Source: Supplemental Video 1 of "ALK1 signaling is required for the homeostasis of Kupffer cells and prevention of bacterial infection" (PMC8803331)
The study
The authors delete the BMP receptor ALK1, or its downstream partner Smad4, in mice and examine Kupffer cells, the resident macrophages of the liver, which sit in the sinusoids exposed to slow-flowing blood.

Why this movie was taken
It compares how circulating bacteria and Kupffer cells behave in control and ALK1-deficient livers. It is confocal intravital microscopy of the liver of living, anaesthetised mice, with a 20x objective. Left panel: Alk1fl/fl control. Right panel: Alk1fl/fl Vav1-Cre, in which Alk1 is deleted in blood-forming stem cells and their progeny, including liver macrophages (the labels shorten Alk1 to Alk). Red: Kupffer cells, labelled by intravenous PE anti-F4/80 antibody. Green: CFSE-labelled Listeria monocytogenes (Lm), 4×10^7 CFU injected into the tail vein as imaging began. Images were taken every 5 s for about 25 min; a clock is printed in each panel. Scale bar 50 µm.

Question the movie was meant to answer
Where do the injected bacteria go over time relative to the Kupffer cells, and does this differ between the two genotypes?

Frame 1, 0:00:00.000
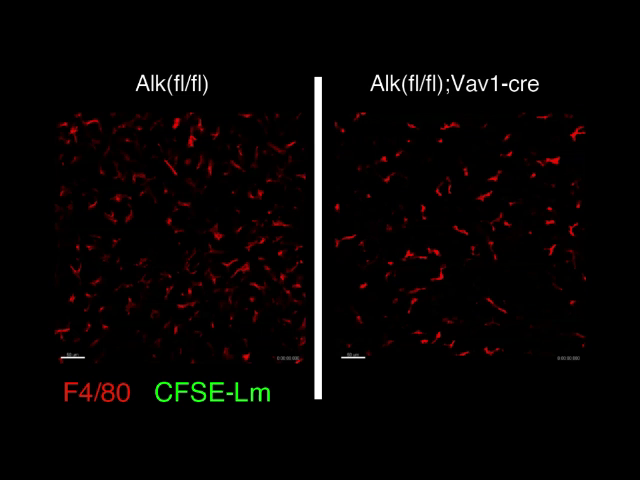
Kupffer cells are macrophages anchored inside the liver sinusoids, where they extend processes into slow-flowing portal and arterial blood. In other work on mouse liver, they capture most circulating Listeria within minutes, partly through the complement receptor CRIg, and then engulf them. Bacteria injected into the tail vein pass through the heart and lungs before reaching this bed, so the experiment asks how well macrophages lacking ALK1 can pull them out of the flow. ALK1 receives BMP9/10 signals, which may help to maintain Kupffer cell identity and capture receptors.

At time zero the filter is in place but unchallenged, as no CFSE-labelled bacteria are visible in either liver. In both, F4/80 marks elongated, bent or branched cells, shapes expected of macrophages lying along narrow sinusoids. The dark gaps between them are unlabelled, and probably hold hepatocytes, endothelium and the rest of the vascular bed. The control has a dense network of F4/80-positive cells, many of them thin and faint; the ALK1-deficient liver has fewer, more widely spaced cells. This suggests a smaller Kupffer cell population, although one field per genotype, imaging depth and antibody labelling could contribute. Capture will therefore have to be judged per macrophage as well as per field.

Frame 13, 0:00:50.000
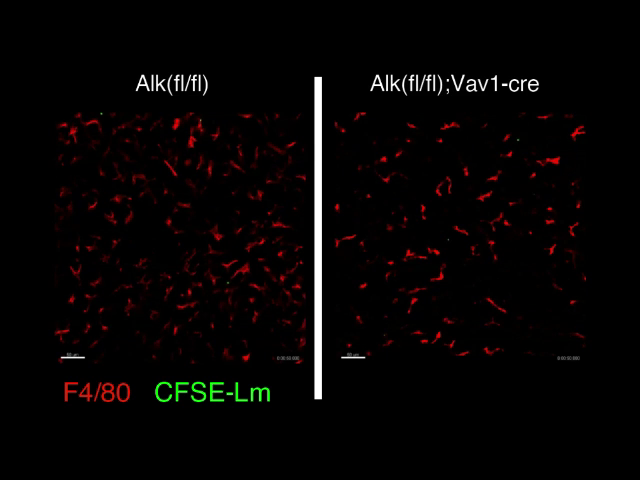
The first Listeria have now reached both sinusoidal beds, and a difference in retention is hinted at, though from only a handful of bacteria. In the control, a CFSE-labelled bacterium appears among the dense Kupffer cells at about 40 s and holds almost the same place until 50 s. A second appears at about 45 s on a strongly F4/80-positive cell at the field's edge and is still there 5 s later. Holding still against flow implies that something has tethered them, probably Kupffer cell receptors, although the first lies roughly 10 µm from clear F4/80.

In the ALK1-deficient liver, a streak about 20 µm long at 40 s is gone by 50 s, probably a bacterium or small clump carried along a sinusoid during the scan. The spots at 50 s lie elsewhere, away from macrophages, so none has yet been clearly seen to stay. The Kupffer cells themselves keep their positions and shapes, so capture at this stage depends on flow delivering bacteria to them.

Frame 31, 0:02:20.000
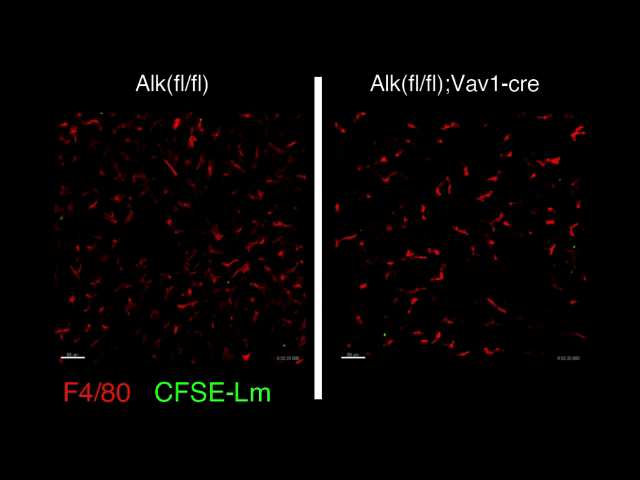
Control sinusoids are starting to accumulate Listeria, because bacteria that stop there mostly stay stopped. The two already in place at 50 s, including the one on the strongly F4/80-positive cell, hold their positions for the whole 90 s. About five more join between 1:10 and 1:40 and remain, so around seven are now fixed, roughly three of them on F4/80. Staying put this long against flow fits firm adhesion, probably to Kupffer cells where they overlap, but whether any have been engulfed can't be resolved here. Many others appear in a single image and are gone in the next, so most still pass uncaptured.

The ALK1-deficient liver can also hold a bacterium: one has stayed put since about 1:05, and another near the far edge since about 1:25. Both lie apart from any clear F4/80-positive cell, so endothelium or a poorly labelled macrophage may be holding them. Most others there are transient, and several near the far edge are too new to judge. With so few bacteria and fewer macrophages, this cannot yet separate poorer capture per cell from a sparser filter.

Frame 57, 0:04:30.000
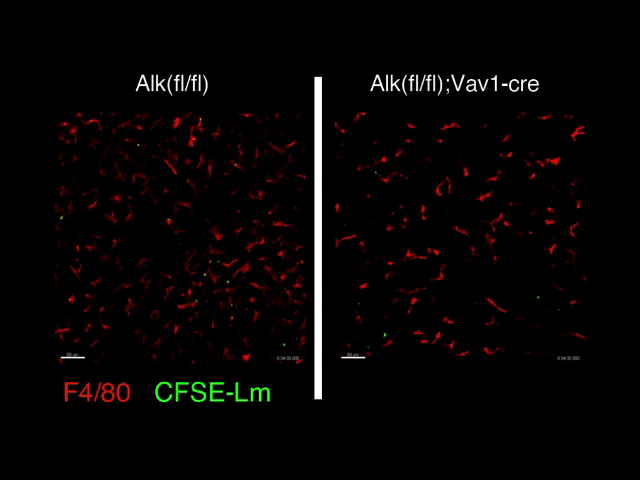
The two livers are now diverging: control sinusoids keep a share of the bacteria passing through, whereas the ALK1-deficient bed keeps almost none. In the control, about twenty CFSE-labelled bacteria are visible at 4:30, up from around nine, and some seventeen of them have held for at least 40 s. About half overlap F4/80, supporting macrophage tethering; the newest still have to prove they stay.

Delivery does not explain the gap. Over this interval, brief spots that last no more than about 25 s are about as frequent in the ALK1-deficient liver (roughly fifty) as in the control (roughly sixty). In the ALK1-deficient liver, one of the bacteria near the far edge held until about 3:35 and then left, and the others there went sooner. The long-held one remains, a second nearby has held since about 2:25, and a bright one has sat between macrophages for 30 s; none is on clear F4/80. Kupffer cells stay put in both livers. Sparser macrophages, weaker capture per cell, or both remain possible.

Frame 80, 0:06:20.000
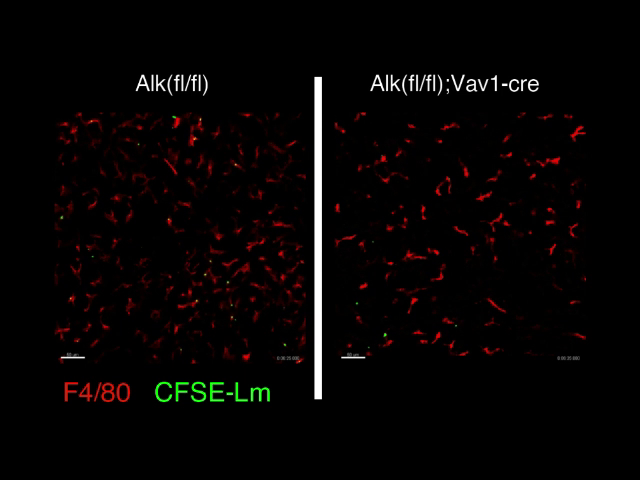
Control Kupffer cells are keeping what they have caught and still adding to it, while fewer bacteria now sweep past them. Nearly all the bacteria held at 4:30 are still in place at about 6:25, and the number fixed rises from about seventeen to about twenty-two. A bright newcomer, probably a small clump, sits against a strongly F4/80-positive cell at the field's edge and has held for about 20 s. More than half the held bacteria overlap F4/80, which strengthens the case for macrophage binding and perhaps early uptake, though surface and internal bacteria can't be told apart here. Brief visitors drop to roughly half their earlier rate, as expected if captured bacteria are being removed from the blood.

In the ALK1-deficient liver, brief visitors are as frequent as before, so circulating bacteria persist. Three bacteria are now stable, none clearly on F4/80: the original one, the fainter one near it and a bright one between macrophages. A faint spot on a loop-shaped Kupffer cell has persisted for about 50 s, so these macrophages may still bind some bacteria. Retention stays rare, probably because the macrophages are sparser, bind less well, or both.

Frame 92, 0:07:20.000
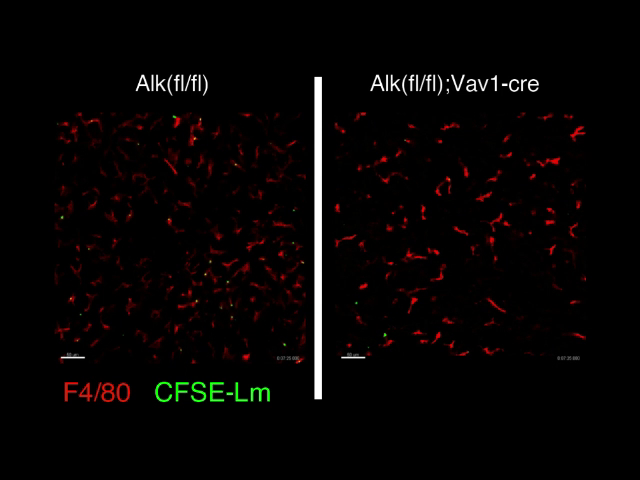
Control Kupffer cells are holding their catch while new bacteria still arrive. Nearly all the CFSE-labelled Listeria in place a minute ago, including those overlapping F4/80 among the dense macrophages, are unmoved. Several new spots appear, some near the field's edge, but most are too recent to count as captured. Such stable retention fits firm receptor binding, probably followed by uptake, which can't be confirmed here.

In the ALK1-deficient liver, the spot on the loop-shaped Kupffer cell has now stayed at the cell's tip for the whole minute, overlapping F4/80. This is the clearest evidence yet that an F4/80-positive cell here can still bind a bacterium, so capture is reduced rather than abolished. The three earlier stable bacteria also persist, one of them faintly. Yet several bacteria that appear around 7:05 to 7:15 between the macrophages are gone by the current frame. Delivery therefore continues past the sparse Kupffer cells, and fewer encounters, weaker binding, or both could explain the low retention.

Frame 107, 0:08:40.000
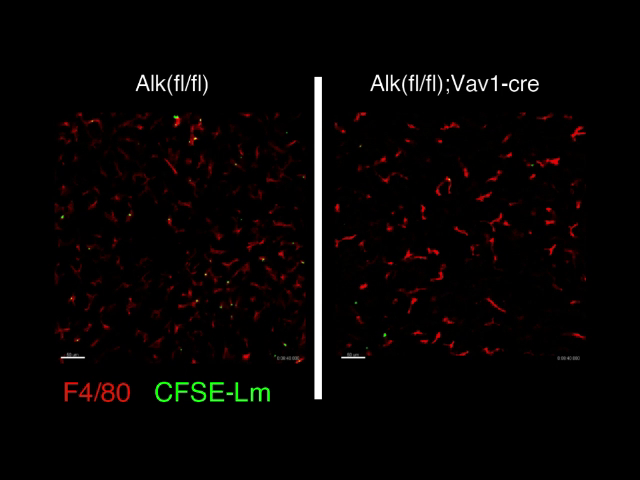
Macrophages in the control liver go on turning arrests into lasting capture, while most bacteria in the ALK1-deficient liver pass its Kupffer cells without stopping. In the control, nearly all established Listeria stay fixed and about five more are held than at 7:20, bringing the total to nearly thirty, some twenty of them on F4/80. The catch is therefore still growing, with slow turnover at its margins. CFSE is also brightening at one site on a strongly F4/80-positive cell, as if that cell were gathering more than one bacterium.

In the ALK1-deficient liver, the bacterium at the tip of the loop-shaped Kupffer cell remains bound, and a weak signal at the tip of another macrophage near the field's edge has held since about 6:50, a probable second capture. At about 8:30, one bacterium overlaps a Kupffer cell and another lies beside a second, each in a single image. Bacteria swept by at random would often overlap a cell in one image, so these are better read as passing than as failed tethering. The earlier stable bacteria persist, the faintest only just visible.

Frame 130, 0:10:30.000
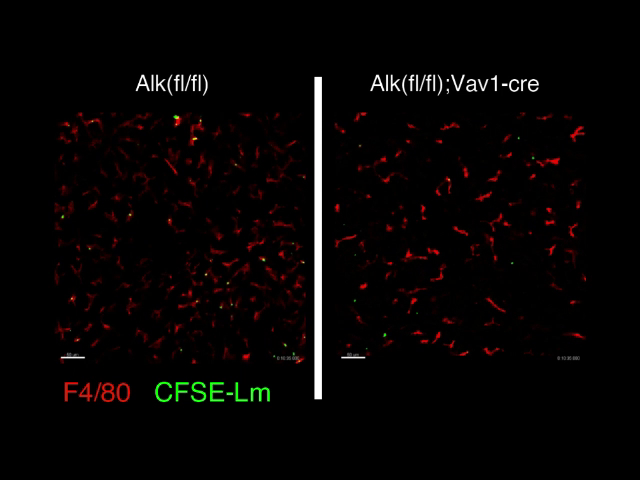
Control Kupffer cells hold almost everything they had caught, and some are loading further. Nearly all established Listeria are unmoved at about 10:35 on the printed clock. At one site on a strongly F4/80-positive cell, CFSE signal more than doubles over about two minutes while most neighbouring spots change far less, so a focus shift is unlikely. More bacteria binding where some are already held would explain it. The clump against the cell at the field's edge has also grown and now partly overlaps F4/80. The few newest spots are too recent to count as captured.

In the ALK1-deficient liver, two Kupffer cells hold bacteria: the loop-shaped one, and one near the field's edge whose weak tip signal has strengthened. The bacterium beside a macrophage at 8:40 was there for one image only, so it was probably passing; another now lies near the same cell. Two bacteria have stopped in F4/80-poor gaps for more than a minute and a half, since about 8:25 and 8:55, and a third for about 20 s. Retention away from labelled macrophages may therefore reflect endothelial or other arrest. Many others appear and vanish, so delivery continues.

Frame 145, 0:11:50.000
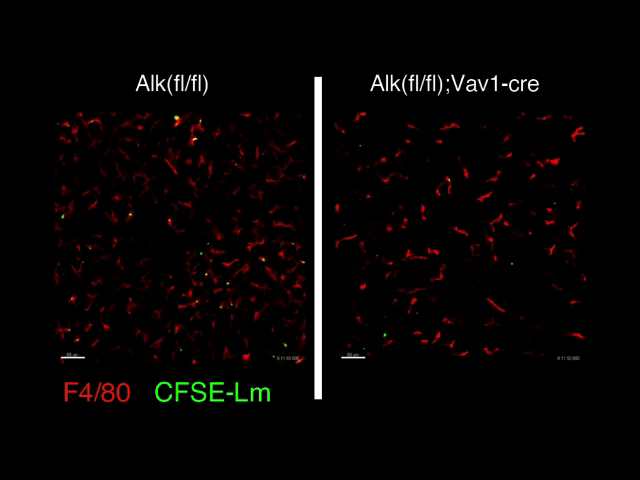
Control sinusoids hold a nearly fixed bacterial load and few new bacteria now reach them, while the ALK1-deficient liver is still swept by circulating Listeria. Brief visitors in the control have fallen to less than half their rate at 2:30–5:00, but those in the ALK1-deficient liver have hardly dropped. Capture that depletes the blood in one mouse and not the other would explain this, although local flow could contribute.

In the control, almost all established Listeria stay in place, about two thirds of them on F4/80. The clump at the field's edge is shifting from beside its macrophage onto the F4/80-positive body, which suggests the cell is drawing it in. Two newcomers near the dense macrophages have held for about 20 s, too briefly to call captured.

In the ALK1-deficient liver, the bacterium in the F4/80-poor region has now stayed put for over a minute and a half. This strengthens the case for arrest on endothelium or an unlabelled cell, although a poorly stained macrophage remains possible. The loop-shaped cell and the one near the field's edge keep their bacteria; the one close to another macrophage at 10:30 was gone in the next image. The Kupffer cells do not move toward passing bacteria.

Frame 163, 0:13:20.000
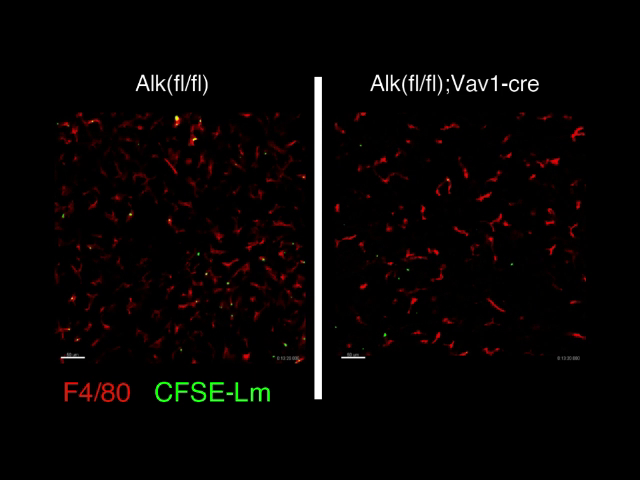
The ALK1-deficient liver is slowly gaining retained Listeria, but away from labelled macrophages. One bacterium stopped in a gap between Kupffer cells by about 12:05 and is still there close to 13:20, after shifting only a few micrometres at the end. A second has held nearby since about 12:45, and a faint third has stopped about 20 µm from a macrophage since about 12:50. Such arrest without clear F4/80 suggests endothelium, an unlabelled cell or slowed flow, though a poorly stained process remains possible.

Most bacteria pass the Kupffer cells. One overlaps a cell's tip at about 12:35 and a bright streak, probably a moving bacterium or small clump, lies beside another at 12:50; both are gone within one image, as expected of transit. The loop-shaped cell and the cell near the field's edge still hold theirs.

In the control, most established Listeria stay fixed on or near F4/80-positive cells, and gains slightly exceed losses. The clump at the field's edge now lies largely over its macrophage, having left the spot where it first stuck, which fits uptake or movement along the cell surface. One bacterium in an F4/80-poor gap is creeping at about 5 µm per minute.

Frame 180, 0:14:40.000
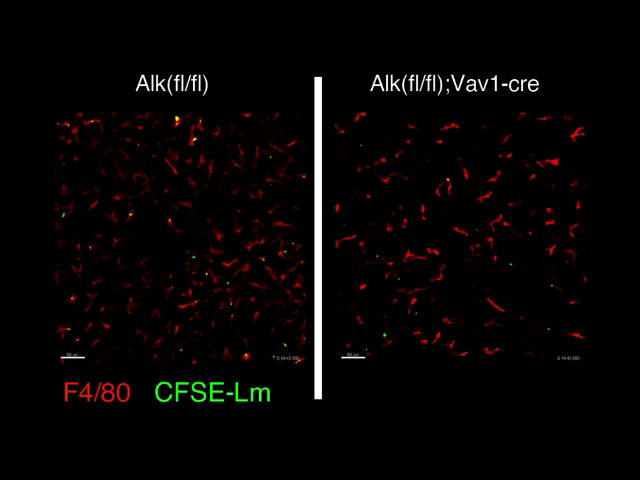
Control Kupffer cells keep adding a little to a stable catch, and a third macrophage in the ALK1-deficient liver now holds a bacterium. In the control, nearly all established Listeria are unmoved. One newcomer has overlapped a strongly F4/80-positive cell near the field's edge for about 15 s, too briefly to call captured. The bacterium in an F4/80-poor gap creeps about 8 µm by roughly 14:00, then slows almost to a stop. It can be followed from image to image, so this is slipping on a tether rather than replacement by another bacterium.

In the ALK1-deficient liver, CFSE appears on a Kupffer cell near the field's edge at about 13:55 and stays for the whole 45 s, close to the neighbouring cell that has held one since about 6:50. With the loop-shaped cell, that makes three macrophages able to bind, so capture is reduced rather than absent. One of two neighbouring bacteria in a gap is gone by about 13:35 while the other stays, so slow gain there is offset by release. The faint bacterium about 20 µm from a macrophage has barely moved, and two new spots elsewhere show that delivery continues.

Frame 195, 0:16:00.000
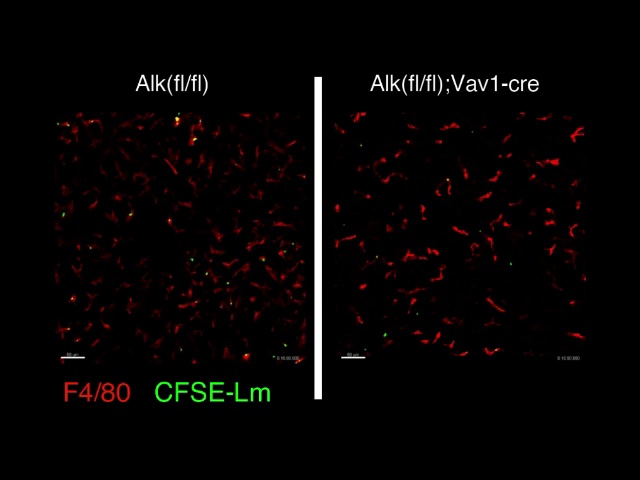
Kupffer cells keep firm hold of bacteria in both livers, while bacteria arrested away from labelled macrophages are less secure. In the control, most established Listeria, including those on strongly F4/80-positive cells, are unmoved. About five mostly dim spots are lost around 15:00, and no new lasting capture offsets them. A newcomer beside a cell already carrying strong bacterial signal is too recent to judge. The bacterium in the F4/80-poor gap creeps another few micrometres.

In the ALK1-deficient liver, the bacterium that reached a Kupffer cell near the field's edge at about 13:55 has now stayed over two minutes and is bright, a clear capture. Its neighbour and the loop-shaped cell keep theirs. The faint bacterium about 20 µm from a macrophage holds until about 15:35, then creeps roughly 5 µm toward it, as expected if flow is dragging a weak tether. Three others present at 14:40, away from most F4/80, are lost by about 15:15, and two at the far edge appear only briefly near 15:35. Several long-held ones in gaps remain.

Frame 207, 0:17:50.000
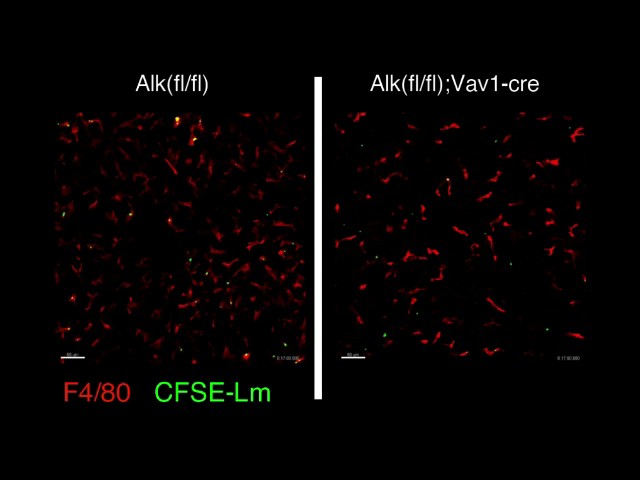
Capture in the control liver now includes a bacterium that seems to settle onto a macrophage. A faint one among the dense Kupffer cells shifts about 5 µm early in the interval, then holds while overlapping F4/80, as if it slid along the sinusoid until receptors gripped it. Nearly all established Listeria stay fixed. The newcomer beside the strongly loaded cell has gone, and another has just appeared. The bacterium in the F4/80-poor gap still creeps slightly.

In the ALK1-deficient liver, the faint creeping bacterium has moved roughly another 10 µm and now lies just off a Kupffer cell's tip, strengthening the case for a weak tether dragged by flow. The loop-shaped cell and the two cells near the field's edge keep their bacteria throughout, so firm binding is not unique to one cell. Another bacterium overlaps a macrophage in a single image at about 16:50. Several fresh spots, one on F4/80 and most in gaps, show that delivery continues after 17 minutes on the printed clock, but are too recent to count as capture.

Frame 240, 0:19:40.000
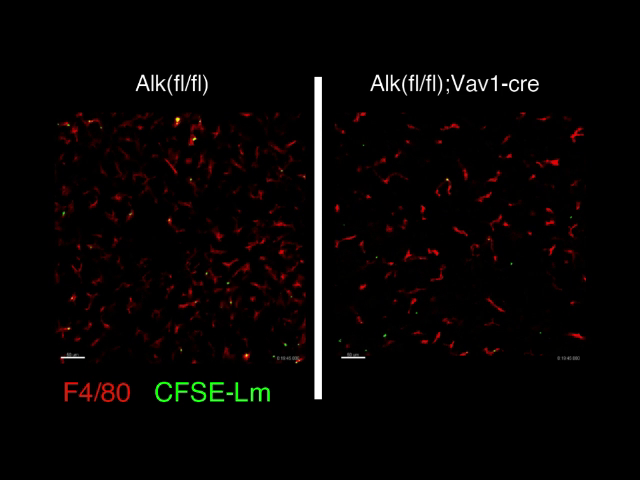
A macrophage in the ALK1-deficient liver now completes a capture. The bacterium that had been creeping along lay just off a Kupffer cell's tip at 17:00; over the next half minute it moves about 10 µm onto the tip, where it stays until 19:45 on the printed clock. It can be followed image by image, so this is a dragged bacterium that a macrophage gripped. CFSE has also appeared on another Kupffer cell since about 17:45, though its signal is still weak. The loop-shaped cell and the two near the field's edge keep theirs, so several cells retain gripping ability without ALK1. Other bacteria still pass, including a streak gone by the next sampled image, while some hold in gaps, one at the far edge since about 18:25.

In the control, most Listeria on or near F4/80-positive cells remain, but losses outnumber gains, and several of the lost spots had already dimmed. The bacterium creeping in the F4/80-poor gap is lost by about 19:25 after drifting some 40 µm since 11:30, as expected of a weak tether, unless it left the focal plane. Few bacteria now sweep through this field, so there is little left to capture.

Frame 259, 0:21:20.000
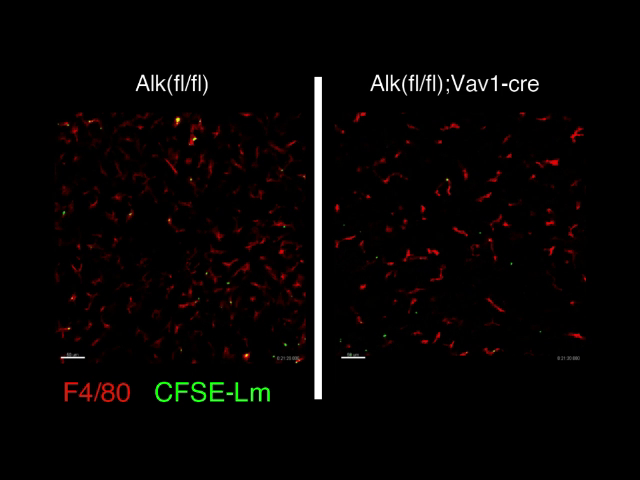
Macrophage binding in the ALK1-deficient liver proves durable once made. The bacterium dragged onto a Kupffer cell's tip is still on it at 21:20, after more than three and a half minutes. Since about 20:50 another bacterium has held about 20 µm away, almost where the first one had paused before it crept in, so flow along this sinusoid seems to deliver bacteria toward the same cell. The loop-shaped cell, the two near the field's edge and the weakly labelled newer capture also keep theirs. Most long-held bacteria in gaps persist, and others appear in only one image, so delivery continues.

Control Kupffer cells keep nearly their whole catch, including the strong signals on F4/80-positive cells. Brief visitors near 20:30 pass uncaptured, and a new bacterium against a macrophage at 21:20 still has to prove it stays. The main contrast is therefore how few of the passing bacteria become bound to macrophages without ALK1, more than how long the bound ones stay.

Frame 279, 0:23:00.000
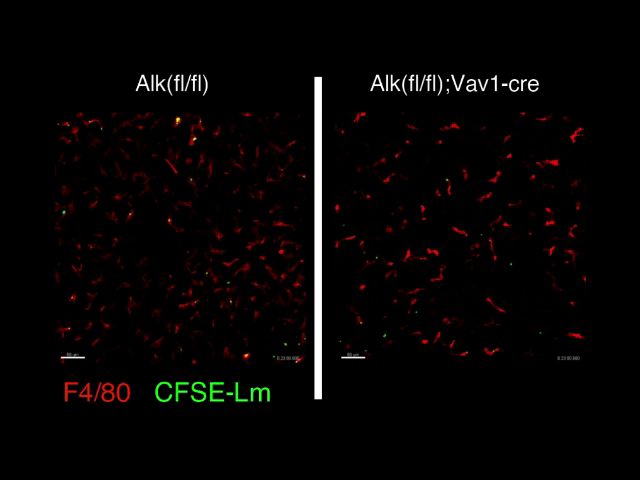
Both livers are close to a steady state, and the contrast between them is still in how many bacteria become bound to macrophages. Control Kupffer cells keep most of their established Listeria, including the strong CFSE signals on F4/80-positive cells. The newcomer against a macrophage at 21:20 is gone by about 21:35, so even a control cell does not hold every bacterium it meets. New arrivals are now rare there.

In the ALK1-deficient liver, the bacterium on the Kupffer cell's tip, the loop-shaped cell's and those on the two cells near the field's edge all remain. The weak signal that appeared on another macrophage about 17:45 has clearly brightened since about 21:45, making at least five cells that hold bacteria. Two visitors beside one Kupffer cell between about 22:35 and 22:45 last 10 s or less, so they were probably passing. Most bacteria arrested in gaps persist, including one at the far edge; the one near the tip since 20:50 creeps a few micrometres toward it. Some F4/80 profiles fade slightly here, suggesting slow focus drift or bleaching.

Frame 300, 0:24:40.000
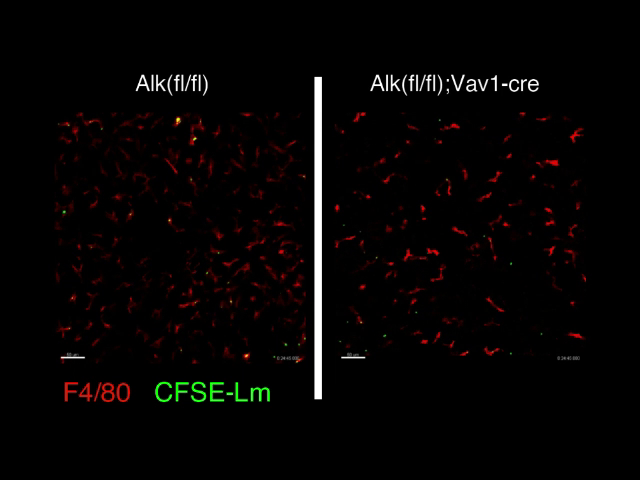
Both livers end near steady state: control Kupffer cells keep almost their entire catch, while the ALK1-deficient bed still lets most visiting bacteria go. In the control, about twenty-five bacteria are firmly held, some eighteen of them on F4/80. One spot among the dense macrophages weakens, and a newcomer nearby is too recent to count.

In the ALK1-deficient liver, about fifteen are held, most of them in gaps. The bacterium near a Kupffer cell tip slips about 5 µm toward it by roughly 23:30, then holds just short of it, so its arrest is adjustable rather than rigid. At least five macrophages, the loop-shaped one included, keep their bacteria, and fresh spots at 24:45 show delivery continuing.

Bacteria therefore accumulate mainly on macrophages in the control, but more often apart from them without ALK1. Sparser cells contribute, yet the movie also shows fewer captures per F4/80-positive cell although more bacteria pass, so capture by each cell is probably weaker. Once bound, bacteria mostly stay in both livers. One field per genotype can't establish how general this is or demonstrate engulfment.

